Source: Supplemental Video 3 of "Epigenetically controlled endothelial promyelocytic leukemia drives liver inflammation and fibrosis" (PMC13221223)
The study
The authors use mouse models of liver injury, human liver samples and cultured endothelial cells to ask how the endothelial cells lining the liver sinusoids relate to immune cells during fibrosis.

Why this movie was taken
It compares immune cells in the livers of living mice given olive oil (vehicle, left) or repeated injections of the liver toxin CCl4 (right; a fibrosis model). Both panels are labelled brd4 fl/fl, the floxed control genotype without endothelial deletion. Imaging is intravital DAOSLIMIT (scanning light-field) microscopy, shown as 3D boxes. Blue: WGA, used as an endothelial marker; green: F4/80, macrophages; red: Ly6G, neutrophils. Blue and green overlap looks cyan. The printed clock runs from 03:00:00 to 04:58:24 (apparently h:min:s) at ×1200 playing speed; what its zero refers to is not stated. The view changes magnification: scale bar 50 µm in the first frame, 20 µm in the last.

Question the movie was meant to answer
Do the number, location and behaviour of macrophages and neutrophils differ between olive oil- and CCl4-treated livers?

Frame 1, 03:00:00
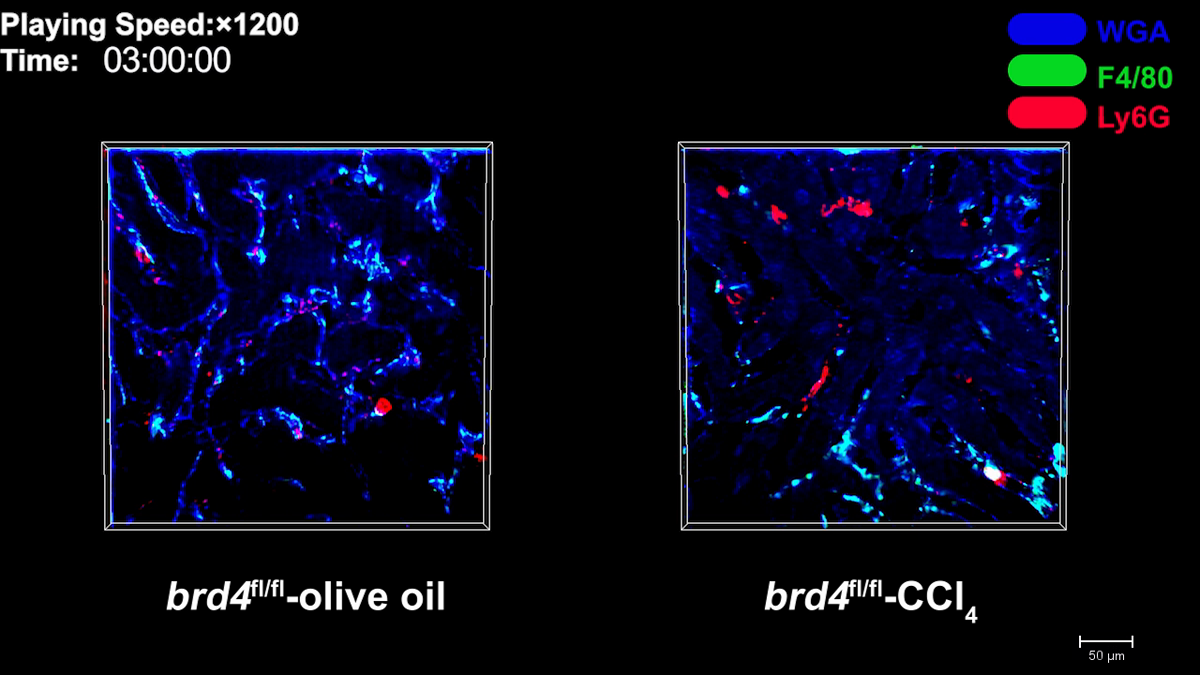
The liver sinusoids are narrow, slow-flow capillaries lined by fenestrated endothelium, which WGA outlines by binding surface glycans. Kupffer cells, the resident macrophages (F4/80), normally sit anchored in these channels, clearing particles and dying cells from the blood, while neutrophils (Ly6G) mostly pass through or pause briefly. CCl4 is known to be converted by hepatocytes into radicals that kill them, mainly around central veins; repeated dosing drives inflammation, sinusoidal remodelling and scarring. The movie asks whether this changes where immune cells settle and how they move.

In the vehicle liver, the endothelium forms a connected, branching network around dark hepatocyte areas. F4/80 signal follows its walls, as expected of resident macrophages. Only a few Ly6G bodies are cell-sized, one of them round; the many small Ly6G specks along the vessels could be neutrophil fragments or antibody taken up by macrophages.

In the CCl4 liver, the sinusoidal outline is fainter and less continuous, with diffuse WGA signal across the parenchyma. Macrophages lie mostly toward the periphery of this field, leaving its centre sparse, and neutrophils appear as larger, elongated or clustered bodies, probably held in or squeezing along sinusoids. One field per condition cannot establish numbers, and a still cannot show motility.

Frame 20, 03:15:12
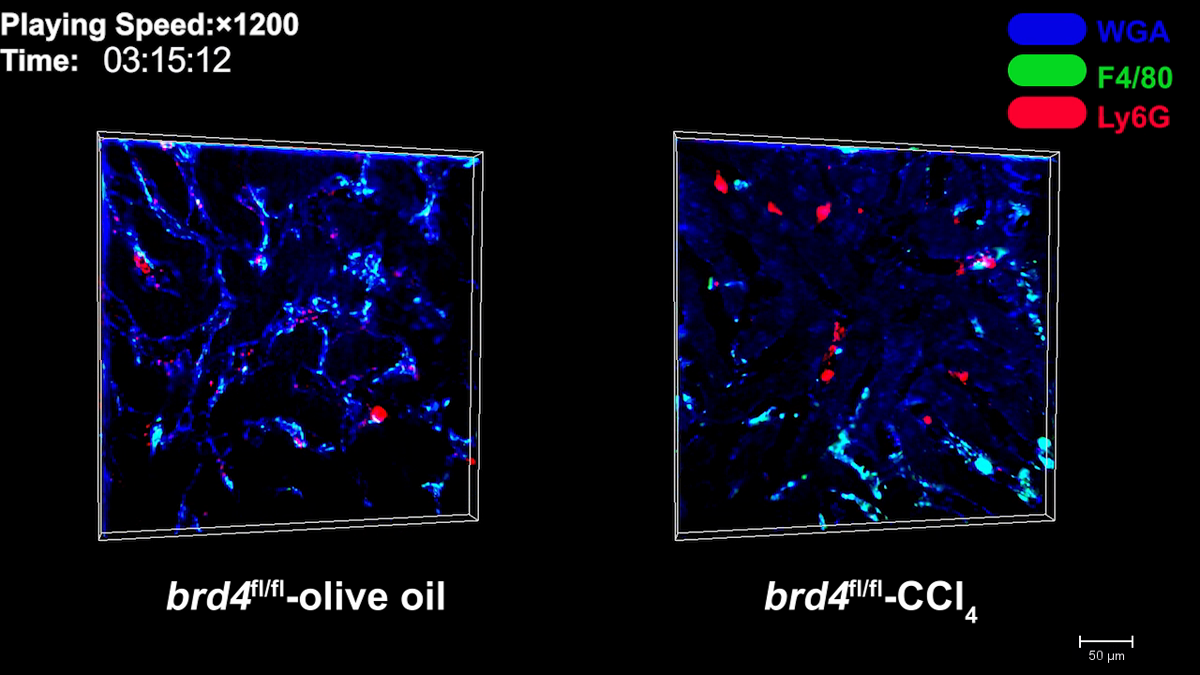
In the CCl4 liver the neutrophils are actively migrating and reshaping, while F4/80 macrophages largely hold their places, as sessile Kupffer cells would. The long Ly6G streak contracts within minutes into a compact body. Near the lower macrophages, the neutrophil that overlapped an F4/80 cell separates and shifts along the same line of macrophages toward the field's centre, leaving the F4/80 cell behind. Beside a macrophage at the opposite edge, a curved Ly6G outline closes into a ring by about 03:09 and then rounds up into a compact body. It vanishes at 03:14:24, when the whole tissue view changes abruptly, so it has probably left the imaged depth rather than departed. A small Ly6G spot sits on that macrophage throughout. Late in the interval, Ly6G signal gathers against another macrophage cluster. Such contacts come and go over minutes, consistent with crawling and pausing rather than carriage by flow, which would be much faster. Chemokines and adhesion molecules on injured sinusoids probably guide this, though neither is imaged.

In the vehicle liver, the round neutrophil stays beside the same vessel for all 15 minutes, so it is arrested, not passing through. Most Ly6G specks also keep their places along the walls, favouring captured antibody or debris over moving cells. A Ly6G body at one side margin has been there since the start, and another signal appears at the upper margin by about 03:06 and persists, so exchange is not absent.

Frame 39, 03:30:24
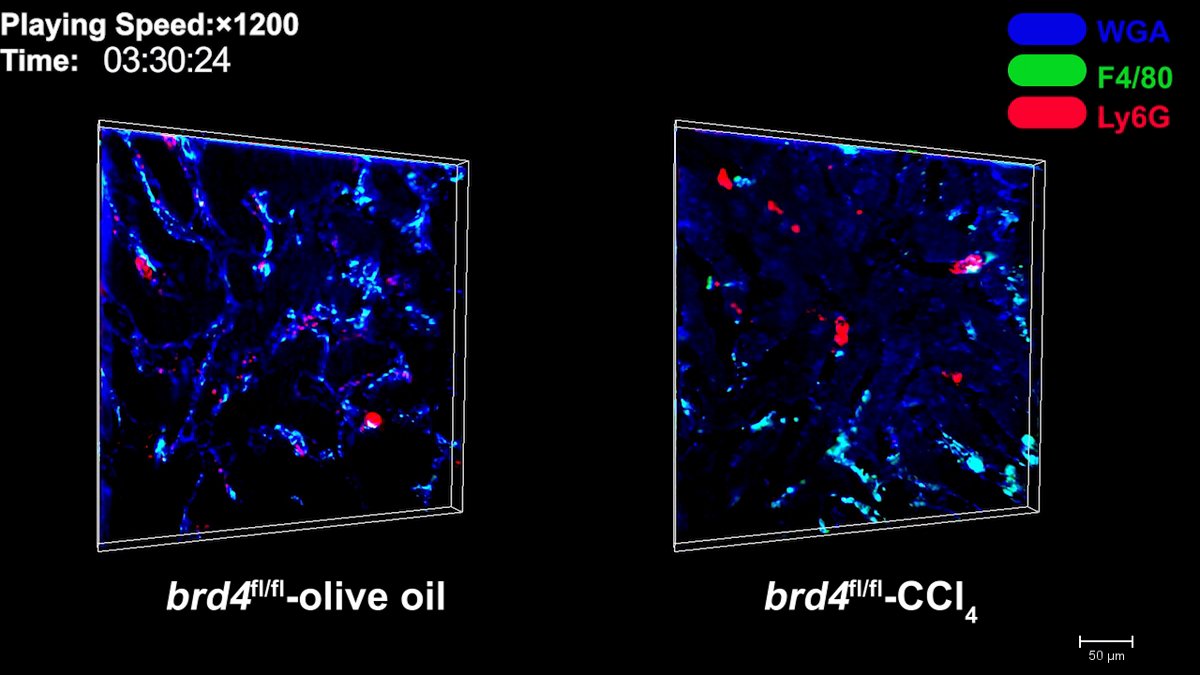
In the CCl4 liver the neutrophils now split into crawling and held cells. In the centre of the field, a drawn-out chain of Ly6G signal gathers into one compact body over about 15 minutes as its lower end moves up roughly 35–40 µm past a fixed F4/80 spot. This is either one neutrophil pulling in its rear or two converging, at a few micrometres per minute, a speed typical of crawling. Near the top, a large neutrophil shifts tens of micrometres and shrinks to a small remnant, probably by leaving the imaged depth. A small Ly6G body near the lower macrophages disappears within minutes. By contrast, Ly6G signal stays and becomes more compact against the upper F4/80 cluster, so this contact is lasting longer than the transient ones; adhesion or early engulfment could explain it. From about 03:28, faint Ly6G pieces return beside the edge macrophage, where a neutrophil lay earlier. Macrophages remain fixed.

In the vehicle liver, the round neutrophil and the Ly6G cluster by another vessel stay put. Of the two margin signals, the one at the side dims from about 03:18 and is only faint now, while the upper one persists and begins to enlarge near the end.

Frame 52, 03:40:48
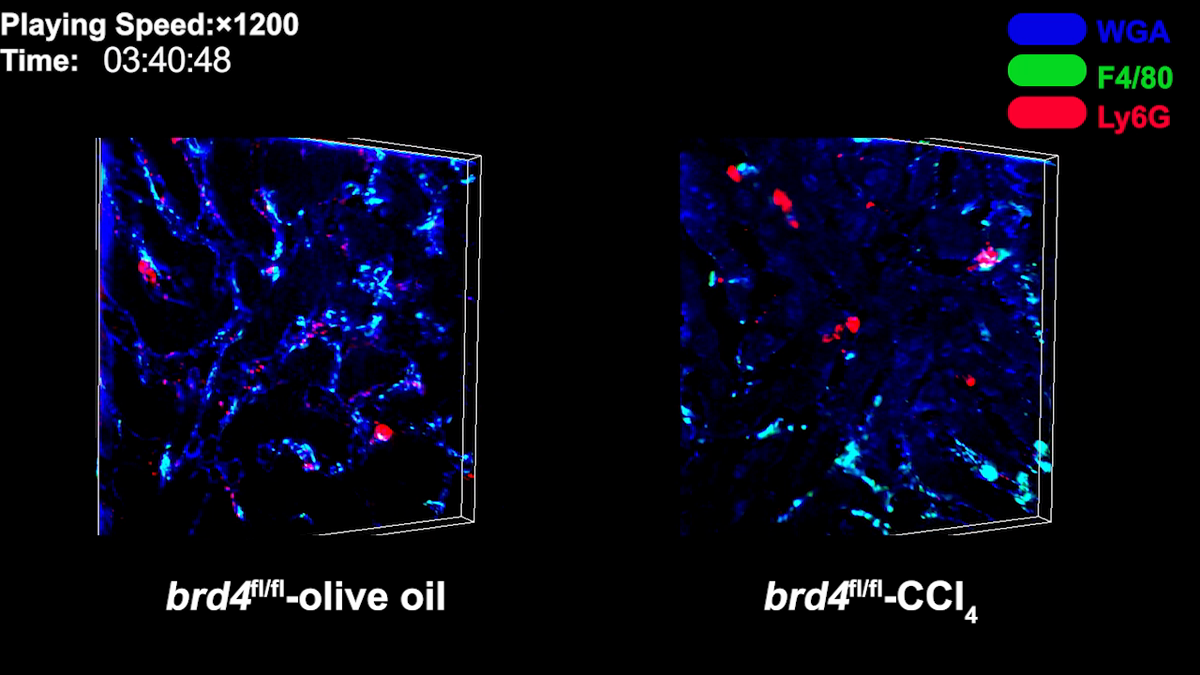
In the CCl4 liver, neutrophils keep remodelling their shape around fixed F4/80 macrophages. The central one, compact at first, ends as a rounded body with a chain of smaller Ly6G pieces behind it. It therefore cycles between gathering and stretching, as a cell does when it probes or squeezes along a narrow channel, although separate fragments are possible. Beside the edge macrophage, the Ly6G pieces fuse into an oval body by 03:32, which slides away about 20 µm in some three minutes and fades beside a line of stationary Ly6G specks by 03:37. This is probably a neutrophil crawling through and then sinking out of the imaged depth. Toward the top, a weak Ly6G pair enlarges after about 03:35, while its neighbour stays beside a macrophage.

At the upper macrophage cluster, the Ly6G signal briefly sends out an extension, draws it back, then becomes patchier but stays intermixed with F4/80. The extension suggests a live, tethered neutrophil and weakens early engulfment as an explanation, though the later patchiness keeps uptake possible.

In the vehicle liver, both larger Ly6G bodies remain arrested; the slight outward shift is the view enlarging. At the upper margin, Ly6G signal grows to roughly cell size by about 03:38, before the view enlarges, so a neutrophil is probably moving into the imaged volume there. The side-margin signal strengthens again.

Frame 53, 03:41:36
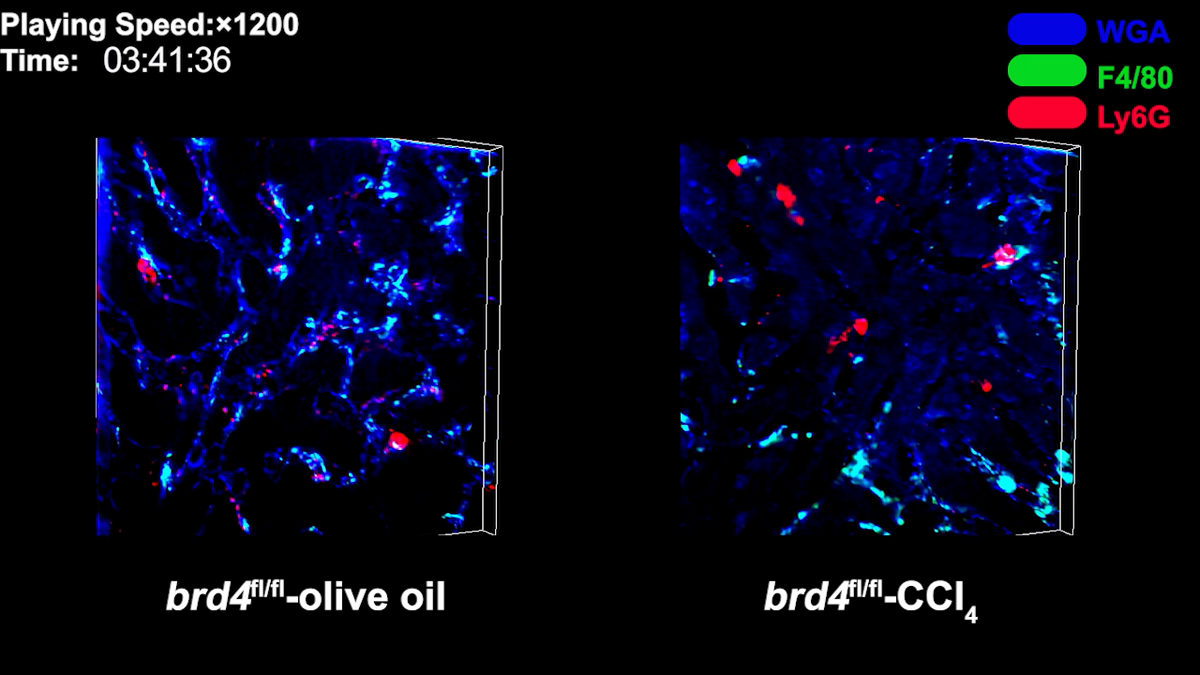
Over these 48 seconds neither liver changes much. The immune cells and vessels shift outward together because the view is enlarging, so this is not migration. At a few micrometres per minute, a crawling neutrophil would cover less than its own length in this time, so the stillness does not mean the CCl4 neutrophils have stopped.

In the CCl4 liver, the central neutrophil keeps its rounded body, and the Ly6G pieces behind it now look more nearly joined. This slightly favours one stretched cell with a thin tail over separate fragments, but the difference is close to frame-to-frame variation. Ly6G also remains intermixed with F4/80 at the upper macrophage cluster, so that contact persists, whether by adhesion or uptake.

In the vehicle liver, both larger Ly6G bodies stay beside their vessels, and the small specks keep their arrangement along the walls, as expected of arrested cells and captured label.

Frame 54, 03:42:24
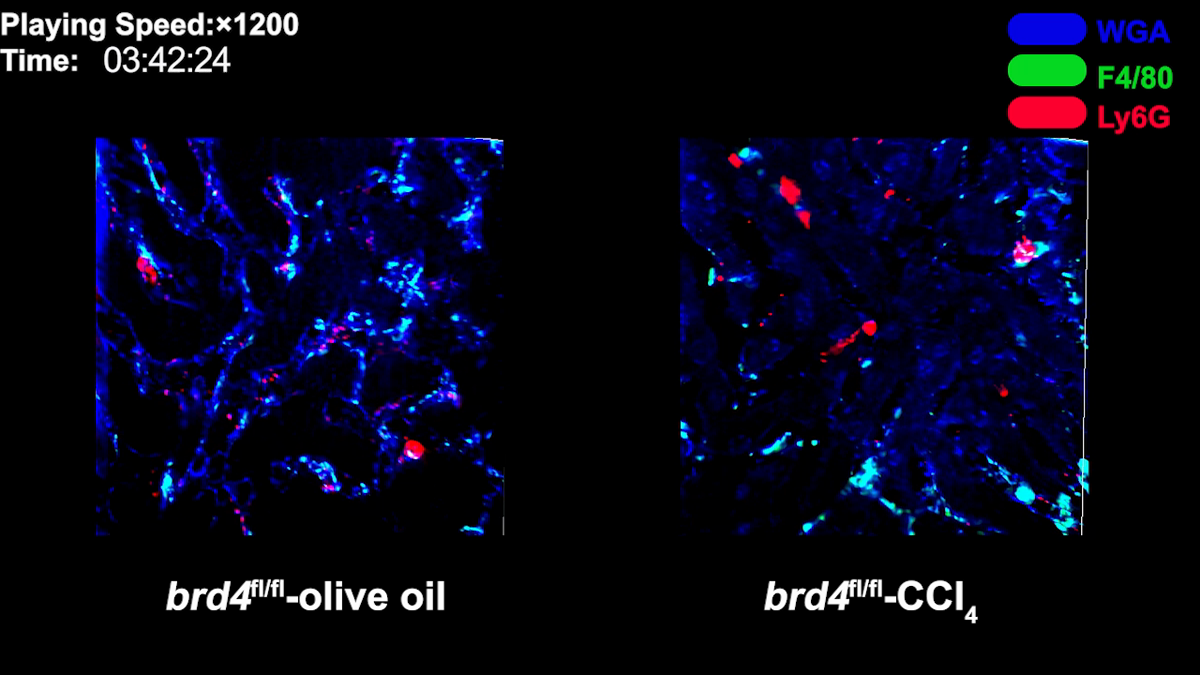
Neither liver changes much over these 48 seconds. The sinusoids and immune cells spread apart together as the view enlarges and turns, so the shared displacement is not migration.

In the CCl4 liver, the one hint of activity is the central neutrophil. Its rounded body persists, while the Ly6G signal behind it becomes a longer, more continuous streak than enlargement alone would give. This again favours a single cell with a trailing tail, probably stretched along a narrow channel, although the turning view could also lengthen it. Ly6G remains intermixed with F4/80 at the upper macrophage cluster, so that contact holds. A small Ly6G body near the lower macrophages looks weaker, but one frame cannot show that it is leaving.

In the vehicle liver, both larger neutrophils remain arrested beside their vessels. Both Ly6G signals at the field's margins are now cropped, so their absence says nothing about departure.

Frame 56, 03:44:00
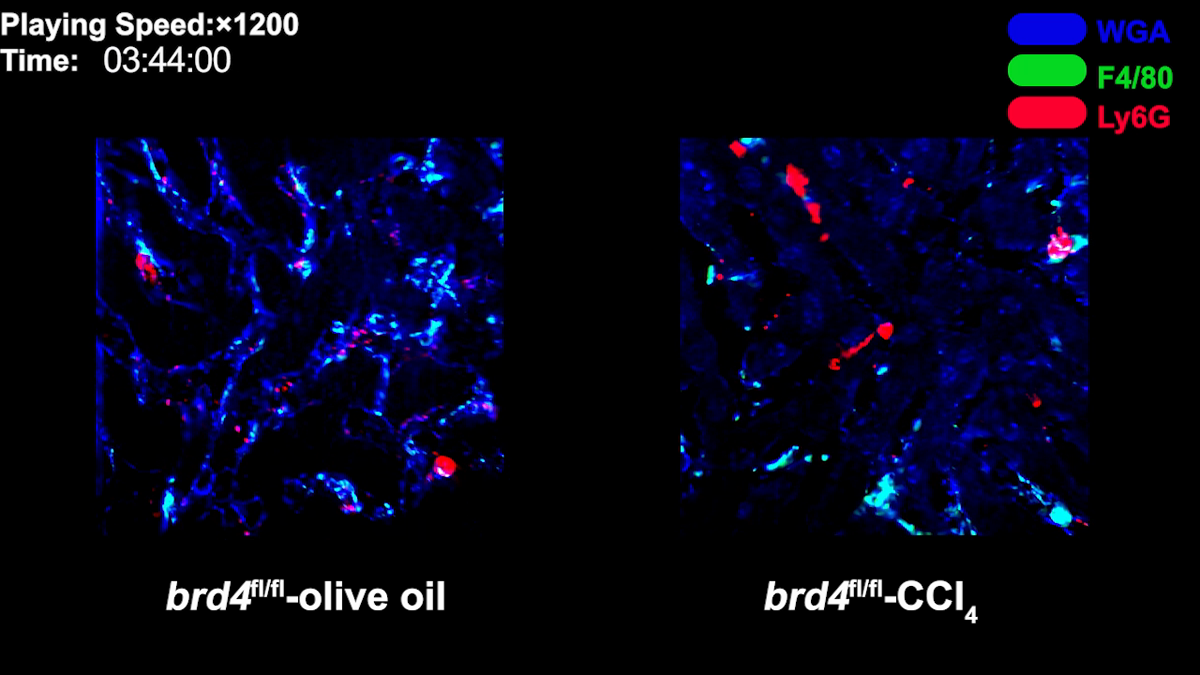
In the CCl4 liver, the neutrophils are reshaping rather than travelling, which is all that crawling at a few micrometres per minute would allow in 96 seconds. The central neutrophil's rounded body is now joined to an almost unbroken tail with a small knob at its end. Scaled for the enlarging view, the tail is hardly longer, so its Ly6G signal has filled in rather than extended. This strengthens the reading of one cell stretched along a narrow channel, although a second cell behind it remains possible.

Near the top, a small Ly6G piece now lies beyond the lower end of the neutrophil pair, along the same line. It is probably a thin protrusion or another part coming into the imaged depth, but it is clear only at the end. The small Ly6G body near the lower macrophages persists, so its earlier weakening was not departure. Ly6G also stays intermixed with F4/80 at the upper cluster.

In the vehicle liver, both larger neutrophils remain beside their vessels, still arrested; the apparent drift is again shared with the tissue.

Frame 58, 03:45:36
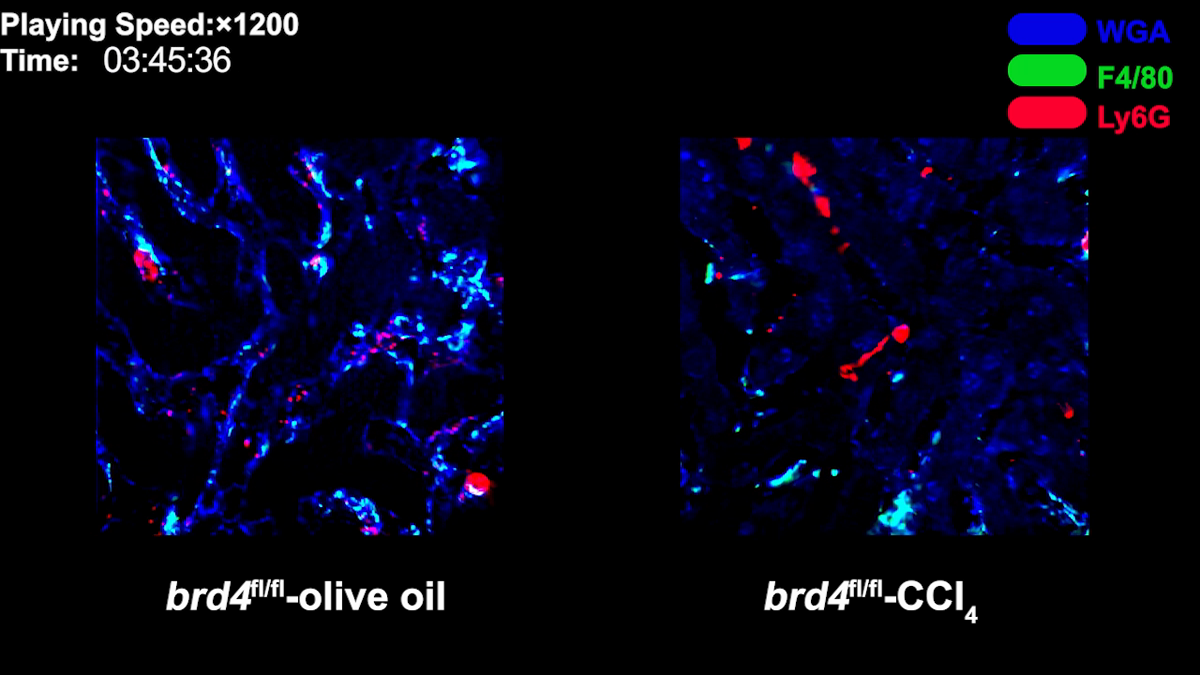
In the CCl4 liver, the upper neutrophil is probably extending thin parts along a narrow channel while its main body stays put. The small Ly6G piece beyond the pair persists, so it was not a passing flicker, and a second piece now lies farther along the same line, beyond what enlargement explains. The line points toward the central neutrophil, so the two may share a sinusoid, though its wall is too faint to trace. Debris or parts entering the imaged depth remain possible.

The central neutrophil keeps its rounded body and nearly continuous tail. The tail grows only with the view, so the cell is holding its stretched shape. The upper macrophage cluster with its Ly6G signal is leaving the view, so the outcome of that contact can no longer be followed.

In the vehicle liver, both larger neutrophils remain arrested. The round one overlaps WGA and F4/80 signal along one side, suggesting sustained contact with the wall or a macrophage there.

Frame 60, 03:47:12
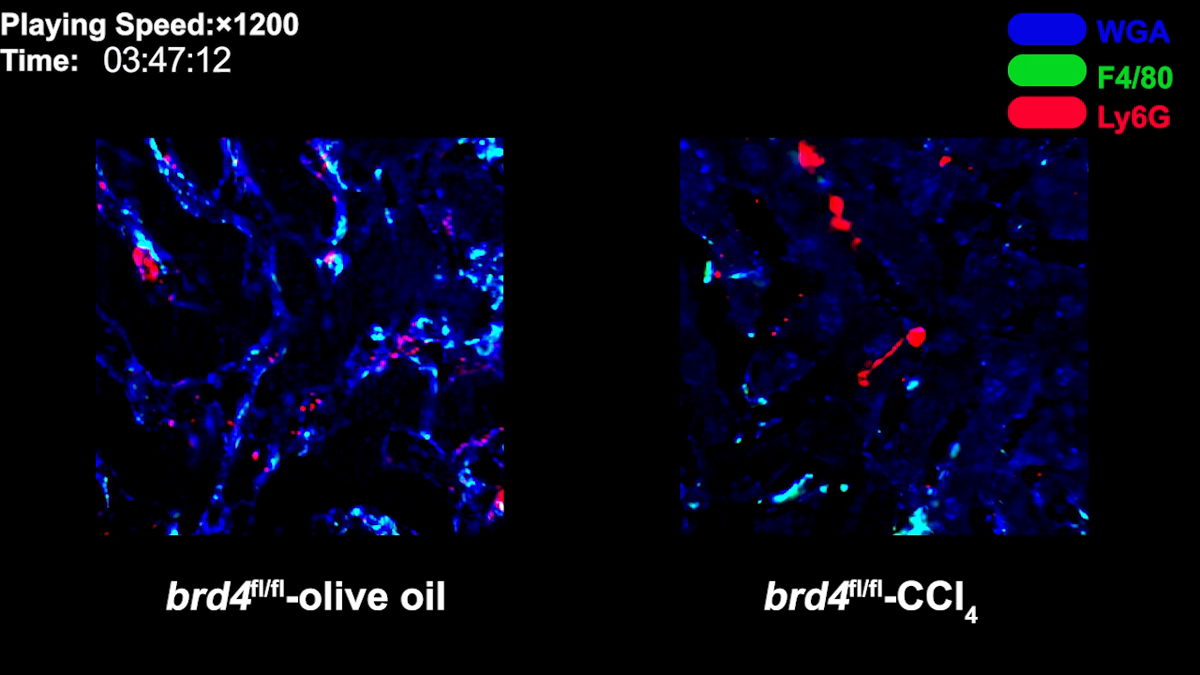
In the CCl4 liver, the lower part of the upper neutrophil pair is probably moving into the thin parts ahead of it. Allowing for the enlarging view, the upper body stays put, while the lower Ly6G body shifts a short way toward the nearest small piece. That piece is now a second lobe joined to the lower body, while the farther piece holds its place. This strengthens the earlier protrusion reading over debris: a crawling neutrophil extends forward and then draws its bulk after it. The gap between upper and lower bodies widens, so they may be two cells, one advancing and one arrested, or one cell stretching across a narrow point.

The central neutrophil keeps its head and tail without clear net lengthening. F4/80 macrophages still in view move only with the tissue.

In the vehicle liver, the neutrophil cluster remains beside its vessel. The round neutrophil is being cropped by the enlarging view, so its loss is not departure and its wall contact can no longer be followed.

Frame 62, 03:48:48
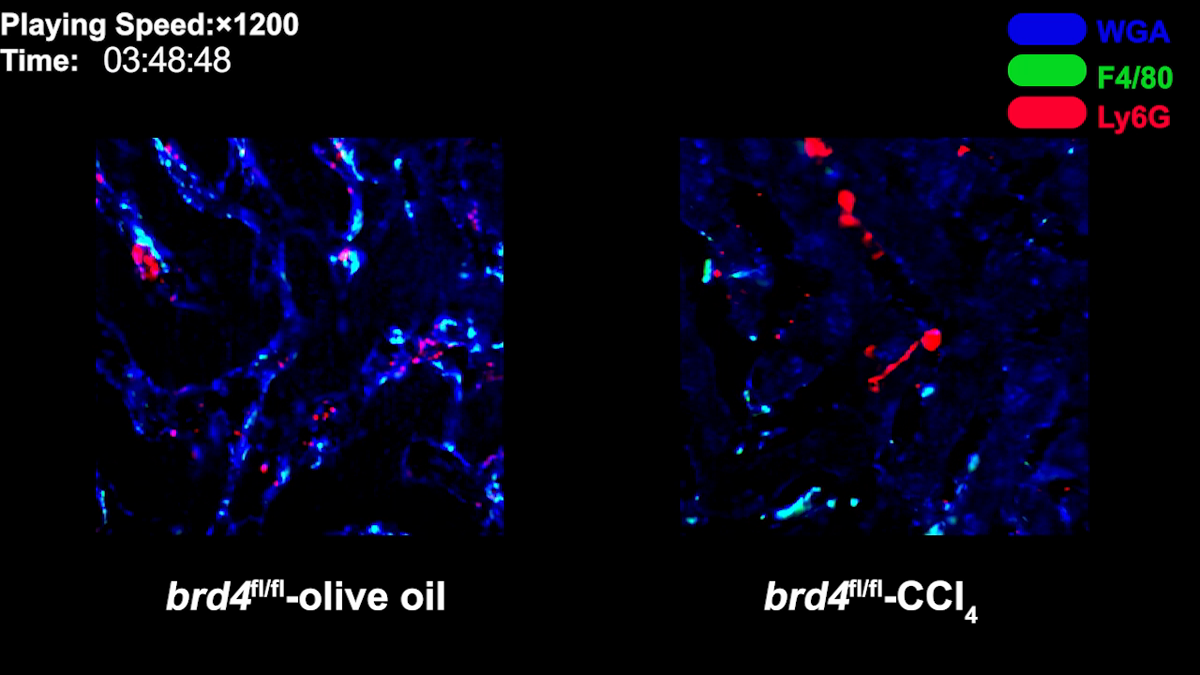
In the CCl4 liver, the upper neutrophil is probably still feeling its way along the narrow path toward the central one. Its two-lobed body keeps its place once the enlarging view is allowed for, so the forward shift of its bulk has paused. The nearest small Ly6G piece also holds, while another appears just beyond it, clear only at the end. Repeated pieces along one line fit a thin, unevenly thick protrusion, although parts entering the imaged depth could look the same.

The central neutrophil keeps its rounded head, and its tail lengthens only about as much as the view enlarges. A new Ly6G spot appears beside the tail's far end, off its axis. It could be a side branch, a fragment or a separate cell rising into depth; one frame cannot decide. The nearby F4/80 macrophages stay fixed.

In the vehicle liver, the neutrophil cluster remains arrested, and small Ly6G specks keep their arrangement. One Ly6G patch stays against an F4/80 macrophage, consistent with captured label or cell remains. Macrophages lost at the edges have been cropped.

